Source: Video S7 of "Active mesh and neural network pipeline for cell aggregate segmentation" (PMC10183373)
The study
The authors build a pipeline that combines a neural network with deformable 3D surface meshes to segment and track individual cells in small aggregates, and apply it to cultured mouse mammary gland organoids.

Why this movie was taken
It displays the segmentation of one organoid (the paper's Movie 1), grown in Matrigel from healthy mouse mammary gland. The original images were dual-view oblique plane light-sheet stacks of membrane tdTomato and the DNA dye SiR-DNA, taken every 11 min for about 24 h. The frames show computed meshes, not raw fluorescence: solid volumes are nuclei, wireframes are cell membranes. Nuclear meshes were manually corrected and tracked; membrane meshes were fitted automatically. Colours appear to distinguish cells, but the paper gives no colour key. Single 3D view; per the caption, centroid motion is removed and the view follows solid rotation of the organoid (how completely is not stated). No clock or scale bar; nuclei are about 8 µm across.

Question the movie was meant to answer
How do the positions, shapes and number of the segmented cells and nuclei in this organoid compare over the imaging period?

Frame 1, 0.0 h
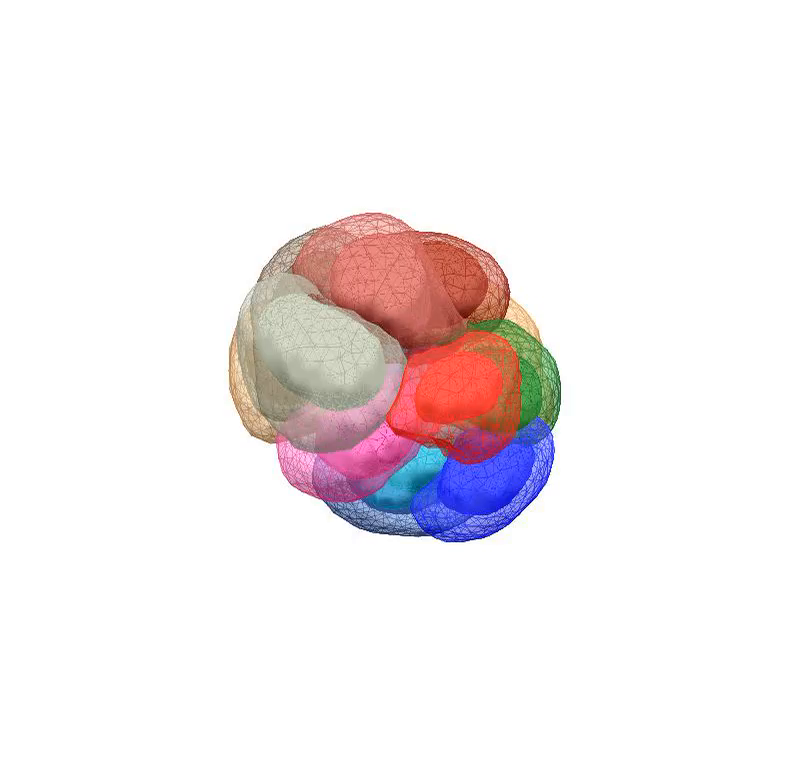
This organoid is a small cluster of mammary epithelial cells growing in Matrigel, a laminin-rich gel that stands in for basement membrane. In mammary epithelium generally, cadherin junctions hold neighbours together, integrins grip the matrix, and actomyosin under each membrane sets cell shape. Such clusters can grow by division, exchange neighbours, rotate as a body and eventually polarise around a lumen. The movie asks how much of this happens in a day, by following each cell's outline and nucleus. Whole-body drift is removed but rotation may be followed only in part, so it is movement of cells relative to their neighbours that reports rearrangement.

At the start the organoid is a compact, nearly round ball, with about eight nuclei clearly visible; adding the same meshes seen from another side, about thirteen cells can be distinguished. The cells bulge where they face the gel and flatten or wedge where they meet, as expected if adhesion enlarges contacts while cortical tension rounds free surfaces. The nuclei are smooth ovoids filling much of each cell, which suggests interphase; none of those visible has the condensed, plate-like form of a metaphase chromosome mass. The nearest nuclei look largest, which may be partly viewing depth rather than cell-cycle stage. A lumen cannot be judged from this outside view.

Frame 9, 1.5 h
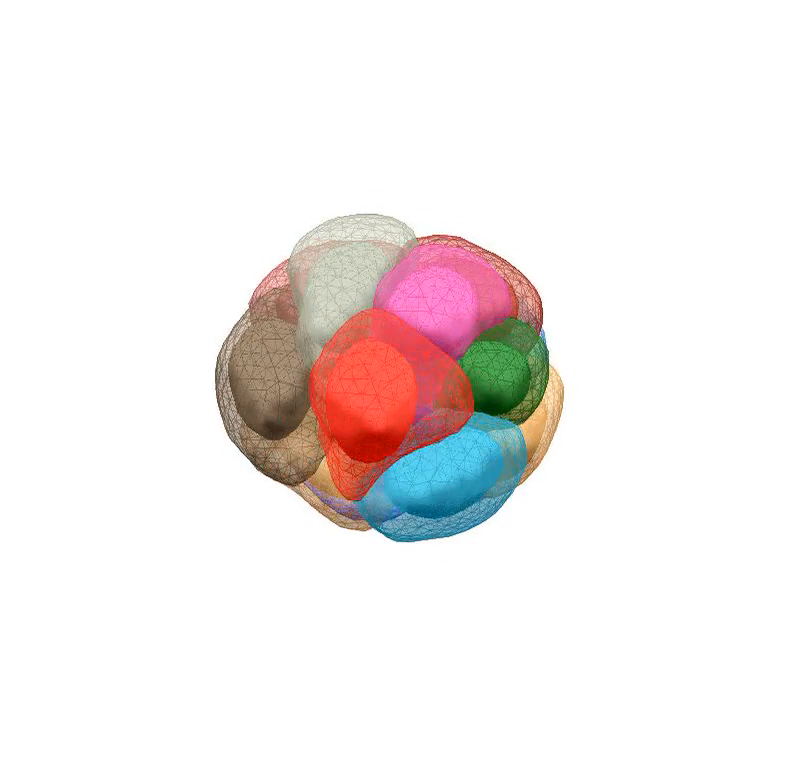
The cells are rearranging quickly inside an organoid that stays compact and about the same size. Within 1.5 h the cells first at the top slip toward the far side, one at the lower edge sinks behind its neighbour, and another emerges from behind on the opposite flank. Some of this may be rotation left uncorrected, but the central cell also slides past its neighbours and appears to gain new ones, so cells probably remodel their junctions while actomyosin pulls them along.

The central cell's nucleus lengthens by 0.2 h and is dumbbell-shaped at 0.4–0.5 h. By 0.7 h it is compact, with another nucleus beside it along roughly the same axis, which resembles division but probably is not. The second nucleus belongs to a neighbour present from the start, and at 0.4 h it still lies as a separate body beside the dumbbell. That neighbour then apparently passes beneath the central cell and comes out on its other side, so the central nucleus was probably squeezed or distorted as the two cells crossed, or imperfectly segmented. It looks broad and rounded again by 0.9 h, and no additional nucleus is evident.

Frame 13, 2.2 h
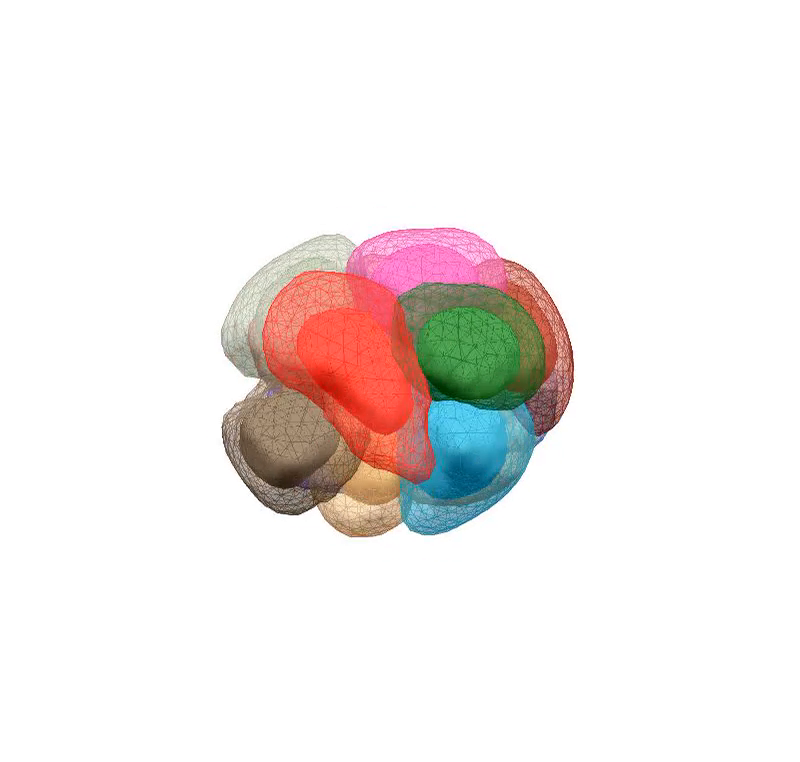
The central cell is changing shape strongly, probably by crawling or being squeezed between its neighbours. It goes from a broad wedge at 1.5 h to a long strap by 1.8 h, and its nucleus stretches with it, showing a slight waist at 1.8 h before becoming a single smooth, elongated body. Interphase nuclei are deformable, so cortical tension and crowding transmitted through the cytoskeleton could do this. Because this nucleus narrows without splitting, it supports squeezing as the cause of the earlier dumbbell too.

Several surrounding cells shift the same way around the cluster, which fits collective rotation or incompletely removed whole-body rotation. That cannot explain everything: the two cells flanking the central cell separate, leaving a cleft by 2.2 h, and the small neighbour on its other side broadens at the surface. The organoid becomes more lobed as contacts probably loosen locally, but it stays cohesive, with no clear gain in cells.

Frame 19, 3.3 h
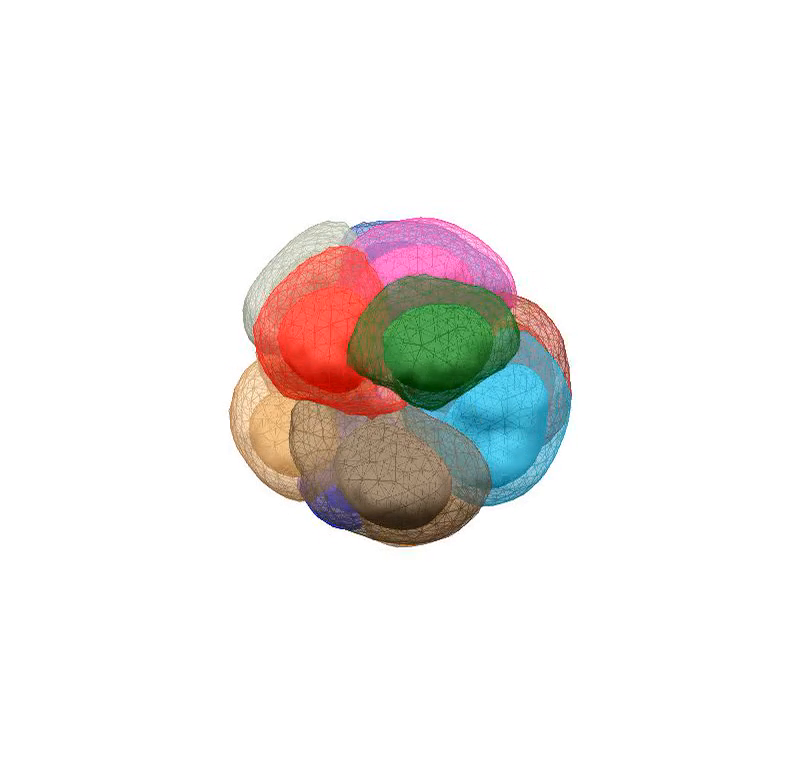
The central cell is giving up its bridging position, and the neighbour below it takes over the vacated surface. The central cell stays strap-like until about 2.7 h, then its trailing end withdraws by 3.1 h. Its nucleus rounds up as it does so and never splits, which fits reversible squeezing rather than mitosis.

Over the same half hour the neighbour slides about one nuclear diameter beneath that end, its nucleus briefly elongated at 2.9 h, and comes to overlap the cell on the far side. Actomyosin contraction probably pulls the tail in while the neighbour crawls into the space, but which leads is unclear.

The lower cells travel around the cluster while the upper ones barely move, so residual whole-body rotation cannot explain this; the cells are shearing past one another. Another cell emerging from behind closes the cleft seen at 2.2 h, and the organoid is compact again. One flanking nucleus develops shallow grooves, perhaps from compression or mesh fitting. No division is evident.

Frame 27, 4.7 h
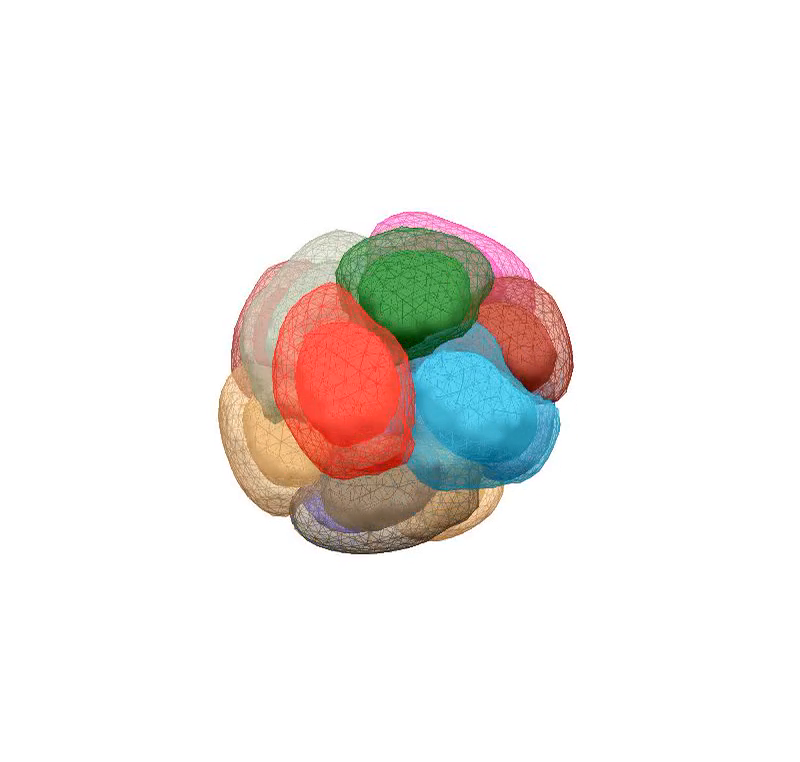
The cells are swapping neighbours, in a step resembling a T1 exchange. At 3.3 h the two upper cells lie side by side, and the right-hand one sits between its partner and the cell with the grooved nucleus. By 4.5 h that cell has moved up and back, and its two former flankers meet beneath it, while the lower cell is displaced to the organoid's edge.

The left-hand upper cell extends a tongue under its partner at 3.5–3.8 h, withdraws it by 4.0 h, then advances into the centre, mostly between 4.2 and 4.5 h. This suggests it first probed the gap; adhesion along the new contact, with contraction of the old junctions, probably then drew the flankers together. Some rotation may contribute, but neighbours moving in opposite directions argue for real sliding.

The grooved nucleus becomes smooth again, so its dents were transient, from compression or mesh fitting. No visible nucleus splits; cells appearing at the margins emerge from behind.

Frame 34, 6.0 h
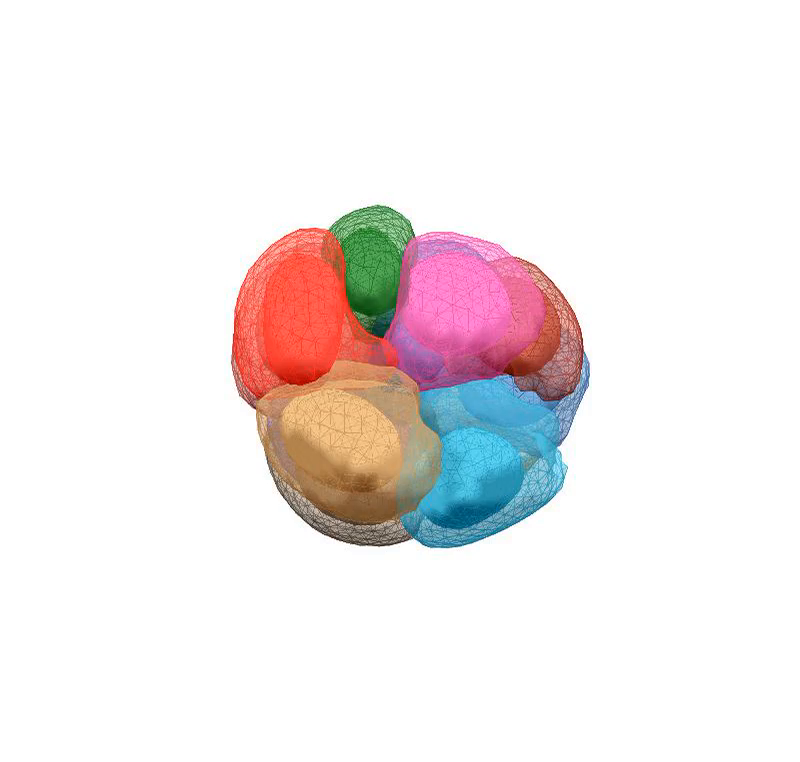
The neighbour exchange seen earlier is being undone at the contact it created, so these junctions last only about an hour before being remodelled. The two former flankers first press together along a longer contact at 4.9–5.1 h. They then part, fastest from 5.6 to 6.0 h, as the left one climbs toward the upper margin and the right one sinks toward the lower edge. A cell from the lower left and one from behind the top converge into the space, reaching each other at least in projection. This resembles another T1-like step. Opposed movements argue against simple whole-body rotation, though turning may help bring the upper cell into view.

The departing left cell keeps a narrow tail toward the centre and its nucleus is elongated at 6.0 h, as if adhesion still tethers it. The opening exposes a deeper cell, not an evident lumen. The sinking cell's nucleus looks smaller, with a second nuclear profile nearby, probably from a cell behind; division is not established.

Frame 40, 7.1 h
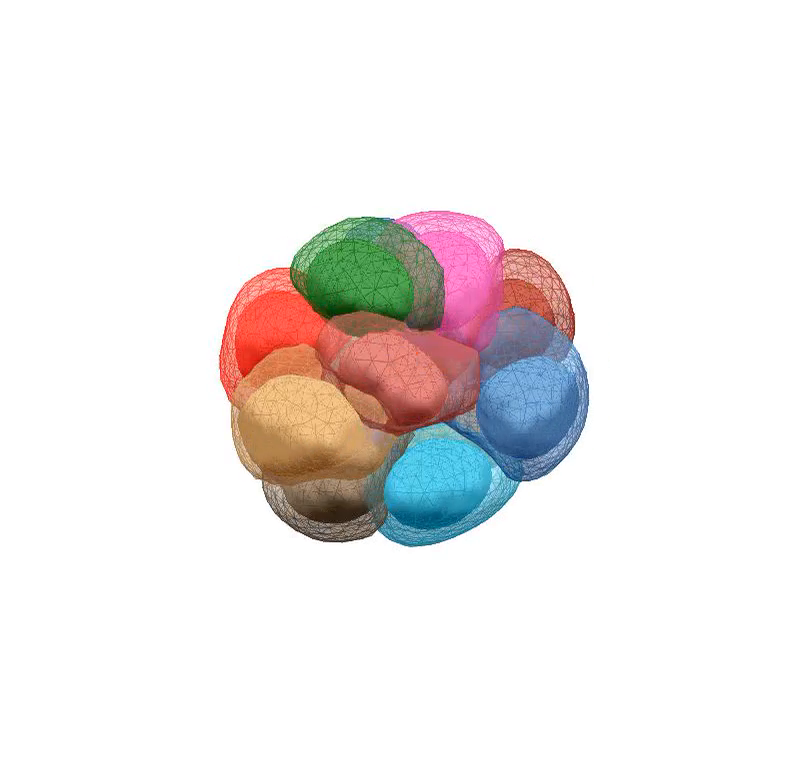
A cell is inserting from beneath its neighbours into the gap between them. From 6.0 to 6.5 h the surrounding cells draw apart: the left upper cell retracts its tail as its nucleus rounds up, and a cell emerges on the right flank, confirming that the second nuclear profile seen at 6.0 h belonged to a neighbour. The gap shows deeper cells, then fills. The newcomer appears beneath the lower-left cell at 6.9 h and occupies the centre by 7.1 h, ringed by neighbours.

Only this last step resembles radial intercalation. Seen from another side, the newcomer was exposed on the organoid's flank until about 6.4 h and then slipped under two neighbours, so it has crossed beneath them from one face to another instead of rising from a resident core. Its bent, slightly waisted nucleus is probably squeezed by the narrow opening, while cortical contraction and new adhesions may pull the cell outward. The lower-left cell shifts aside as the newcomer surfaces, and the top cell slides over its left neighbour; whole-body rotation alone would not produce this. The gap looks like transient loosening rather than a lumen. About nine nuclei are now visible, but the increase reflects uncovering; no division is evident.

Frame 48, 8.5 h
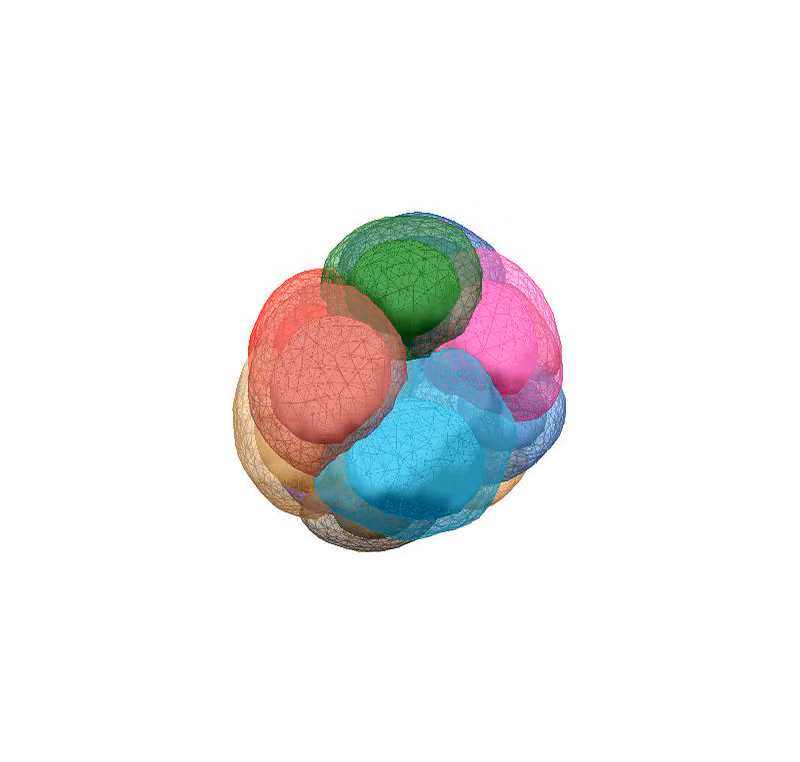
The newcomer completes its insertion and then makes way for another cell. Its bent nucleus broadens by 7.3 h and is a smooth oval by 7.6 h, while the cell spreads and slides over the lower-left cell. This recovery supports elastic squeezing through a narrow gap, though coming nearer the viewer probably adds to the apparent nuclear size.

As the newcomer moves aside, the lower cell extends a broad protrusion over its right-hand neighbour from 7.8 h and reaches the centre by 8.4–8.5 h, its nucleus following only part of the way. The front of the protrusion probably forms new adhesions before actomyosin brings up the cell body. The top cell stretches leftward by 7.6 h, then rounds up and shifts back by 8.5 h, so it may have been transiently tethered.

The upper cells' late clockwise shift could include residual rotation, but the reversal and protrusion require local remodelling. The organoid ends rounder, its surface gap largely sealed. Fewer nuclei are exposed because cells overlap; no division is evident.

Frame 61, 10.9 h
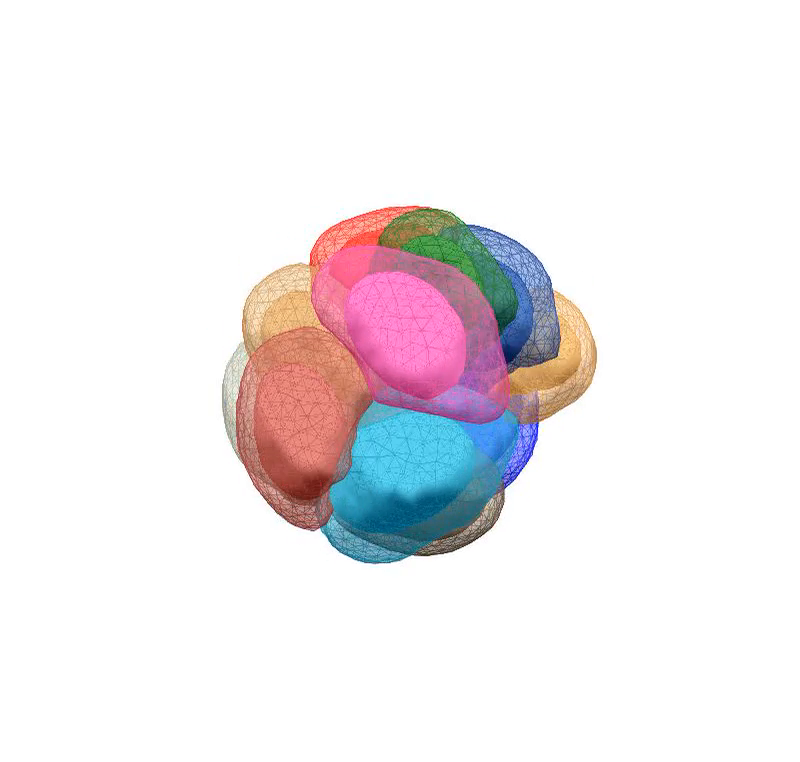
The right-hand cell takes over the central position, while the lower cell's advance fails. The lower cell withdraws its protrusion by 8.9–9.3 h without its body following, so that extension was probably exploratory or lost its adhesion, rather than the first step of migration I suggested earlier.

As the protrusion retreats, the right-hand cell pushes a tapered front into the junction between its neighbours. Its nucleus follows by 9.8–10.2 h, and by 10.9 h the cell spreads over the top cell. Front adhesion followed by actomyosin pulling the nucleus forward would explain this order.

The left-hand cell moves down as the right-hand cell moves up and inward, while the lower nucleus barely shifts, indicating local sliding. Several marginal cells rise together, however, so residual rotation probably contributes. The left nucleus elongates, and its notch at 10.2 h soon disappears, consistent with squeezing or mesh fitting. The organoid becomes more lobed but stays cohesive; newly exposed cells emerge from behind, with no evident division.

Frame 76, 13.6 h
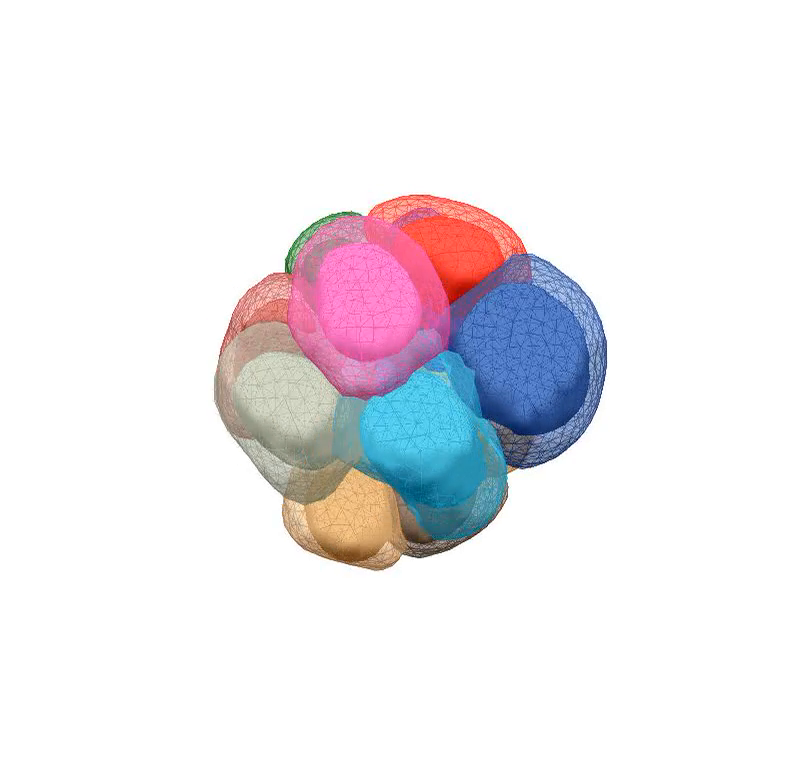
A cell has passed under its neighbour and come out on the other side. This upper-right cell pushes forward beside the central cell by 11.8 h, displacing it leftward. The central cell then slides back over it, narrowing it to a wedge at 12.4 h and nearly covering it by 12.7 h. By 13.6 h the wedged cell lies behind the central cell's opposite flank, and the central cell touches the large cell to its right. Adhesion along this new contact, with contraction of the lost ones, probably made the exchange lasting.

The lower cell spreads sideways into a strap at 12.4–12.7 h, then shortens again by 13.6 h; its nucleus stretches and recovers with it, as in earlier reversible squeezing.

The left cells rise while the right cell descends, so clockwise rotation probably contributes, but the buried cell crosses against it. The right cell's nucleus looks elongated at 13.1 h, then large and round, probably mostly through uncovering and approach, although growth before mitosis is possible. No nucleus visibly divides.

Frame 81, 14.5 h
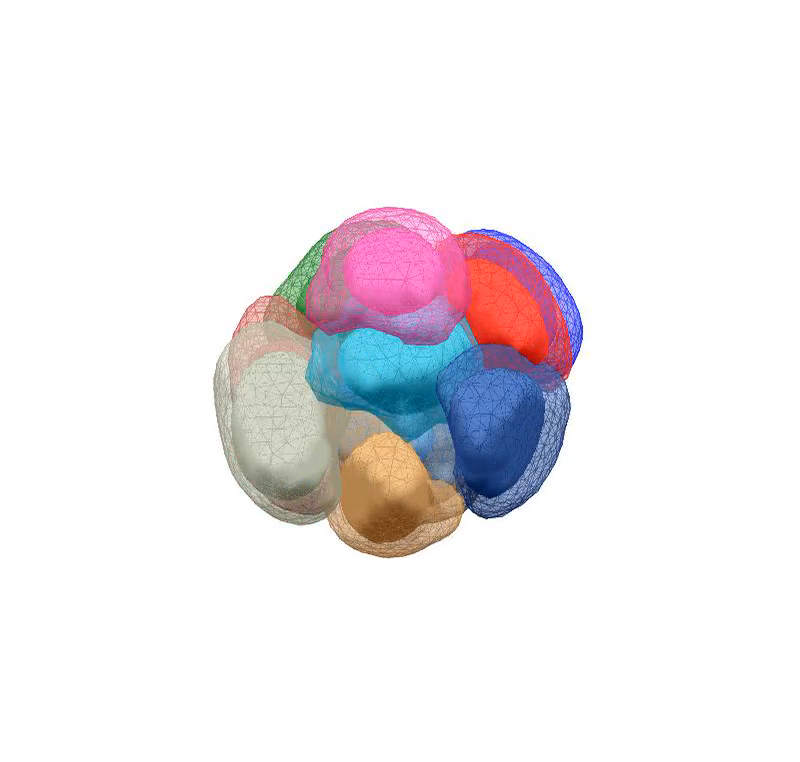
The lower central cell is wedging itself between its two upper neighbours, undoing the contact I had thought might last. By 14.0 h its front separates the upper cell from the large right-hand cell and reaches the cell at the upper right. Its tail still points down until about 14.4 h, then is gone by 14.5 h as the cell broadens sideways beneath the upper cell, perhaps through new adhesion at the front followed by rear contraction.

The right-hand cell slides down over the central cell's flank. Its large, round nucleus becomes narrow and slightly waisted at 14.2–14.4 h, then shortens without splitting, which favours squeezing over the premitotic growth I raised earlier. The left cell reaches inward at 14.2–14.4 h, then withdraws, its nucleus elongated along the organoid's edge.

The upper right's shift may include clockwise rotation, but both flanks descend while the centre rises, so cells are sliding. Withdrawal opens a recess exposing deeper cells, not an evident lumen.

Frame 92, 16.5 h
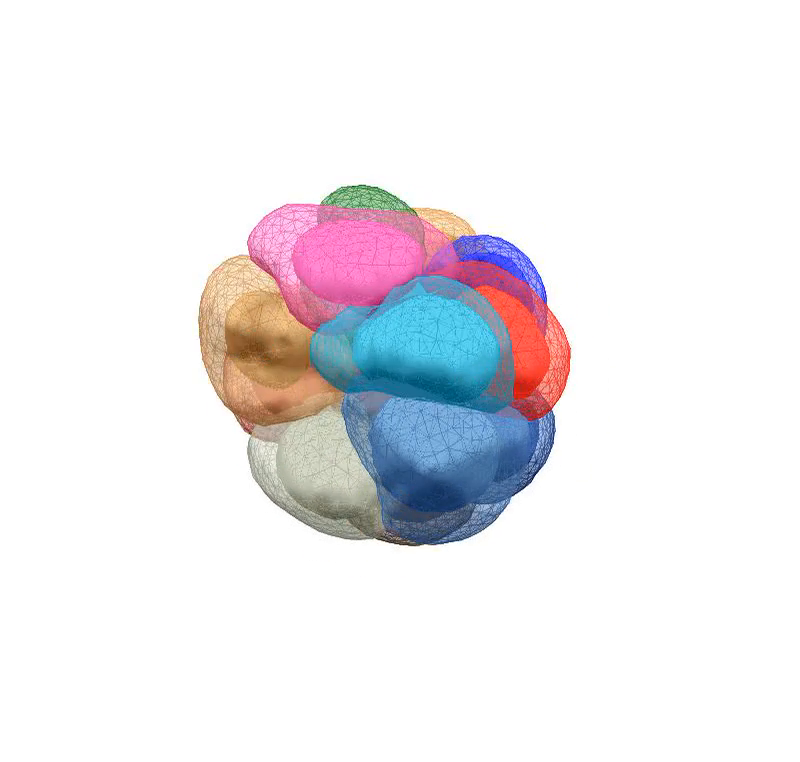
A cell from beneath its neighbours surfaces through the recess seen at 14.5 h, supporting the view that it was a loosened gap rather than a lumen. Seen from another side, this cell still reached the organoid's edge on a different flank at 14.0–14.4 h, so it has probably crossed under its neighbours instead of rising from a resident core. By 14.9 h it is wedged between the lower cell and the right-hand cell, its nucleus narrow and upright. The nucleus broadens into a large oval by 15.6–16.2 h as the cell spreads beneath the central cell and over the right-hand one. This repeats the squeeze and recovery of the earlier newcomer, though approach toward the viewer probably adds to the nuclear size.

The displaced lower cell is pinched at 14.7–14.9 h, crosses over the left cell by 15.3 h, then slides more slowly to the left margin. It probably trades old contacts for new ones as it crawls or is pushed. The left cell shifts downward as this neighbour climbs past, so residual clockwise rotation cannot explain both. The central cell moves little, partly covering the upper-right cell, but its own nucleus is bent at 14.9–15.1 h and oval again by 15.6 h. Cells appearing at the margins emerge from behind, and no nucleus visibly splits.

